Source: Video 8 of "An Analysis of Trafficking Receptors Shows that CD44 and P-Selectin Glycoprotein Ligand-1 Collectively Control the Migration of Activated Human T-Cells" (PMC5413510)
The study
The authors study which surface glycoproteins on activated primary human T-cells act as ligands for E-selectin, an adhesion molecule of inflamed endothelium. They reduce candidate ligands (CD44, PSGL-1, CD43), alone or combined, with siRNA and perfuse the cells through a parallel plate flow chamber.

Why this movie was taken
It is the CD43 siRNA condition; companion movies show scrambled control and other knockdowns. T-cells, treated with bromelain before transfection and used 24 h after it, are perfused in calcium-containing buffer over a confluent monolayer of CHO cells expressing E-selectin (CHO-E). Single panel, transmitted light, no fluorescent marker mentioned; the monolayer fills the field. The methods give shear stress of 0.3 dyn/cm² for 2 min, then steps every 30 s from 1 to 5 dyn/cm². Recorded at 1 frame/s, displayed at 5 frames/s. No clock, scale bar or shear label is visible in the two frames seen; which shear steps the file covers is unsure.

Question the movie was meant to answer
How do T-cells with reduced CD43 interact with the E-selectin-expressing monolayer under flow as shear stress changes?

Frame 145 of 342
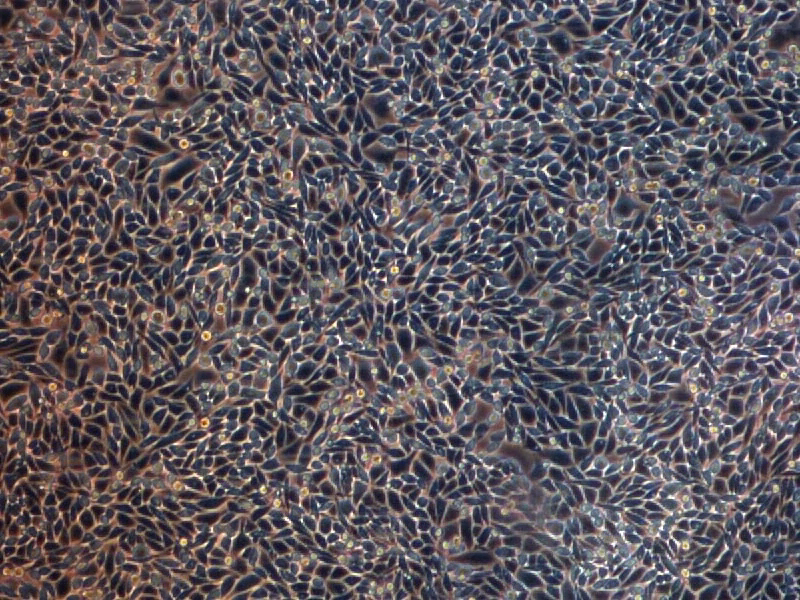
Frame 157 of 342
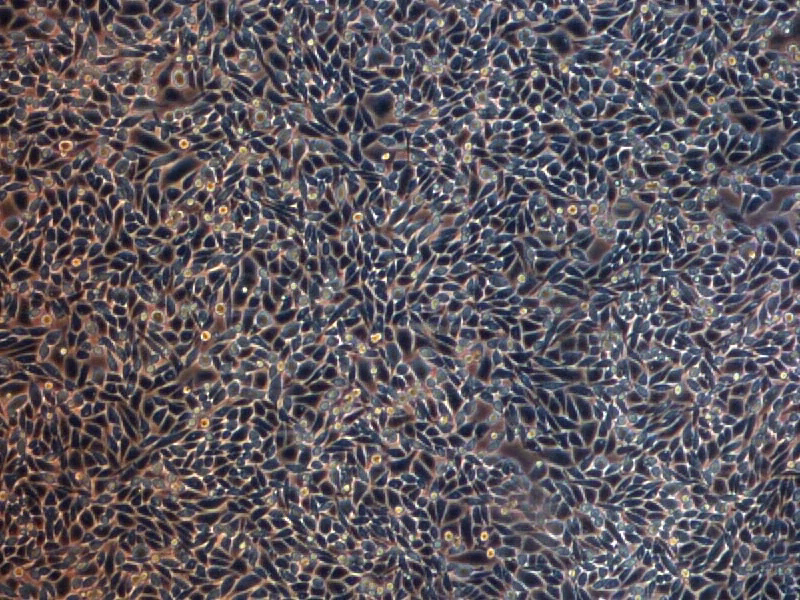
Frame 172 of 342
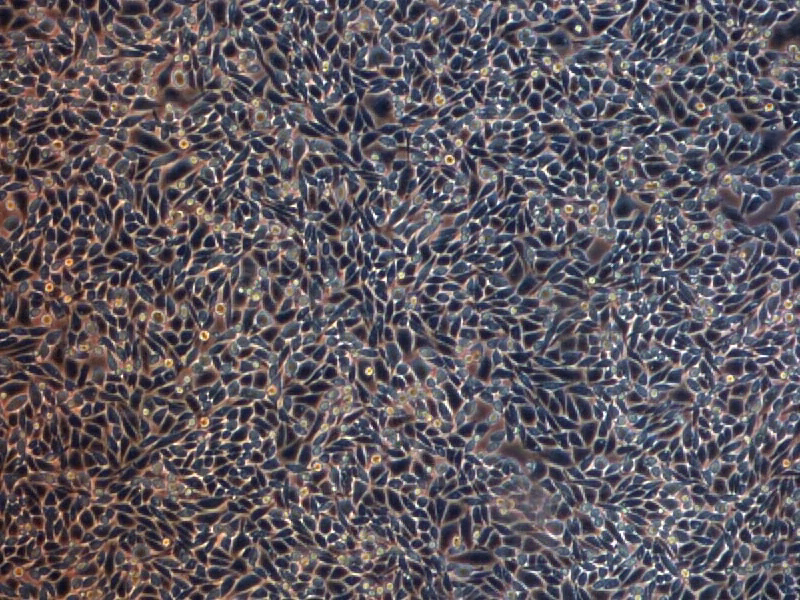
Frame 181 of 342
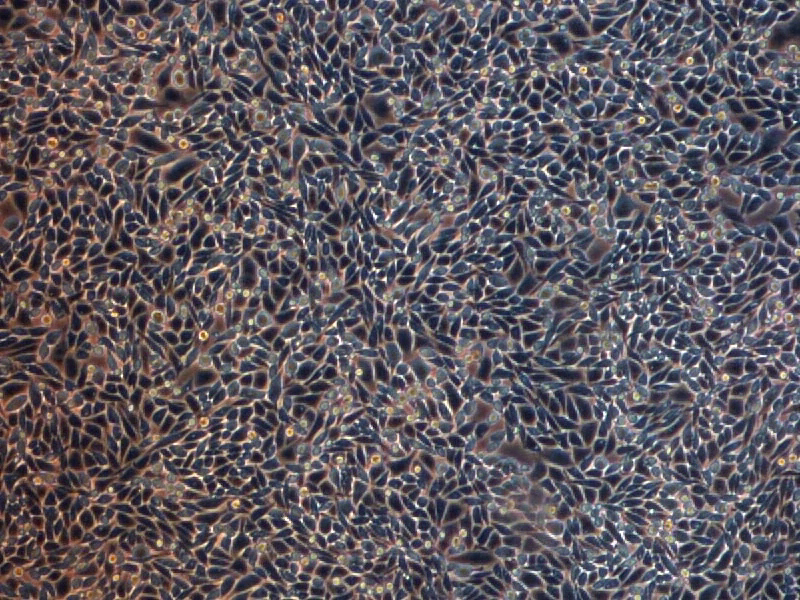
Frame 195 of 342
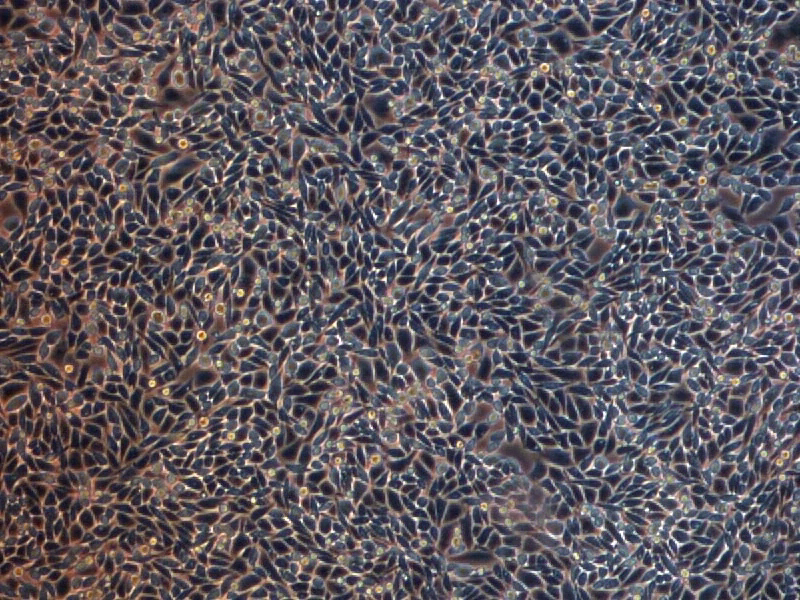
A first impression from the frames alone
Two neighbouring T-cells on almost the same patch of monolayer behave in opposite ways for minutes: one nearly arrests, the other rolls across much of the field. Seen in the sampled close-ups: one bright round cell is absent from its spot in the early frames and present by about 145. It shifts about one diameter between about 166 and 176, when the notes place the second shared acceleration. After that it creeps only about one and a half diameters up to frame 342. A second cell beside it at about 195-208 leaves and can apparently be followed to about 316, travelling roughly 25-30 diameters in a nearly straight line. Because the slow cell arrived during perfusion, it is a T-cell and not a rounded CHO cell, which removes the main caveat on the immobile cells in the notes. Because the two start within about a diameter of each other, large differences in flow or in the underlying CHO cell are unlikely as the first cause, so a difference between the T-cells is favoured. Inference: the creeping cell may have far more E-selectin ligand, more residual CD43 or PSGL-1, longer tethers, or an integrin contribution on top of selectin bonds. The usual CD43-knockdown average would hide two such populations.

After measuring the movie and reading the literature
One creeping T-cell beside a rolling one
In one pair of T-cells on a sticky cell layer, one crept while its larger neighbour rolled past and away, a real difference that belongs to a rare slow tail also present in the control movie, with its cause untested.

Activated T-cells roll on E-selectin by making bonds in front and breaking them behind, so speed depends on ligand, tethers, cell size and the E-selectin underneath (established knowledge). The first reader saw two touching cells behave very differently and proposed that the T-cells differ, perhaps as two populations.

What could not be tested comes first. The movie has no ligand label, no integrin blockade and no shear label, so the mechanism is open. My mode test was not checked for power to find a class of a few per cent.

What is seen is one pair in one movie. The slow cell is absent at frame 142 and present at 143, then tracked in 200 of 200 frames while moving only 26 px. It came from flow, so it is not a resident CHO cell. A second cell enters at about 176, touches it at 194-204 and rolls to about x 535 by 313. Its automatic track broke, so its identity is a visual judgement.

The second cell did not start beside the first, looks about a fifth larger in the contact frames, and was slower on the shared patch, about 0.8 px/frame, than later, about 2.2. Even so, on that patch in the same frames it was about six times faster than the creeping cell. That favours a difference between the cells, as the reader said. So does persistence: the same track keeps its speed at 20-40 px distance (rho 0.31) where different tracks do not (-0.02).

Substrate is not excluded. Different tracks within 8 px agree (rho 0.26), but some of these may be pieces of one broken track, so this is an upper value.

Two populations are not shown. In the CD43 movie 12 of 472 sharply arriving tracks are as slow as this one; in scrambled control 36 of 459. One mode is not rejected in the CD43 movie (p 0.61). Against this, two Gaussians fit better than one, scrambled is borderline (p 0.095), and PSGL-1 rejects one mode (p 0.005), where debris or CHO cells may contribute. Slow tracks being commoner in scrambled gives no support to escape from CD43 knockdown.

The paper plots rolling counts, not T-cell speeds, in the passages and Figure 4 that I read. Slow rolling through tethers and ligand clustering is published. I conclude: a true observation, a cell-level difference partly supported for this pair, no distinct population demonstrated, cause untested.

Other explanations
1. Size and drag: 35% contributory, under 10% sole. For: second cell looks larger; size-speed rho 0.20 in this movie. Against: rho only 0.09 (p 0.05) in scrambled; blob areas in the patch overlap (58 against 57-74); a 20% diameter difference is unlikely to give 6- to 27-fold speed (inference). 2. Local E-selectin or topography: 30% contributory, 12% sole. For: second cell was slower on this patch; different tracks within 8 px correlate, rho 0.26, against 0.02 at 60-120 px. Against: those pairs may include fragments of one broken track, so 0.26 is an upper value; the second cell passed at about one diameter and other cells within about 1.5-3 diameters without stopping. 3. Discrete high-ligand T-cell class: 12%. See mode-test results both ways. Escape from CD43 knockdown in particular: under 5%, since slow tracks are commoner in scrambled (36 of 459 against 12 of 472). 4. Integrin-strengthened near arrest: 15%; for, the creep slows with time; against, nothing specific; untested, and shear steps are not labelled. 5. Cells replacing one another: excluded for the slow cell (200 of 200 frames), about 5% for the second. 6. Drift or splicing: not supported.

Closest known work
Nearest opened: PMC5663538 (passages): velocity histograms of large cell numbers rolling on P-, E- and L-selectin; its two peaks separate rolling from free-flowing cells, not two kinds of roller; purified selectin, LS174T cells in the histograms. PMC8280113 (opened, passages): tethers, slings and clustered CD44/PSGL-1 give slow stable rolling of KG1a cells on E-selectin, and speed falls with E-selectin density; offers mechanisms, no neighbour comparison. PMC5413510 (opened): same experiment, counts only. PMC4928115: abstract in search only. Left as new: one neighbour pair and per-track speed spreads from these movies; no new principle.

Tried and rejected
Low-threshold detector gave many static false tracks from monolayer contrast; replaced by a higher threshold and a sharp-arrival filter. The filter matters: without it slow tracks late in the CD43 movie were 26 of 359 (7.2%), with it 8 of 369 (2.2%); it removes false tracks and probably some real slow cells. Companion movies first failed because flow there runs rightwards (54 moving tracks in scrambled); mirrored, 967. A centroid follower took the slow cell for the second cell before frame 193 and lost it after about 245. Shear steps could not be marked: mean speed rises near frames 140 and 170 without a clear staircase, so shear is not controlled in the correlations. Time-weighted slow share: 5% CD43, 9% scrambled.

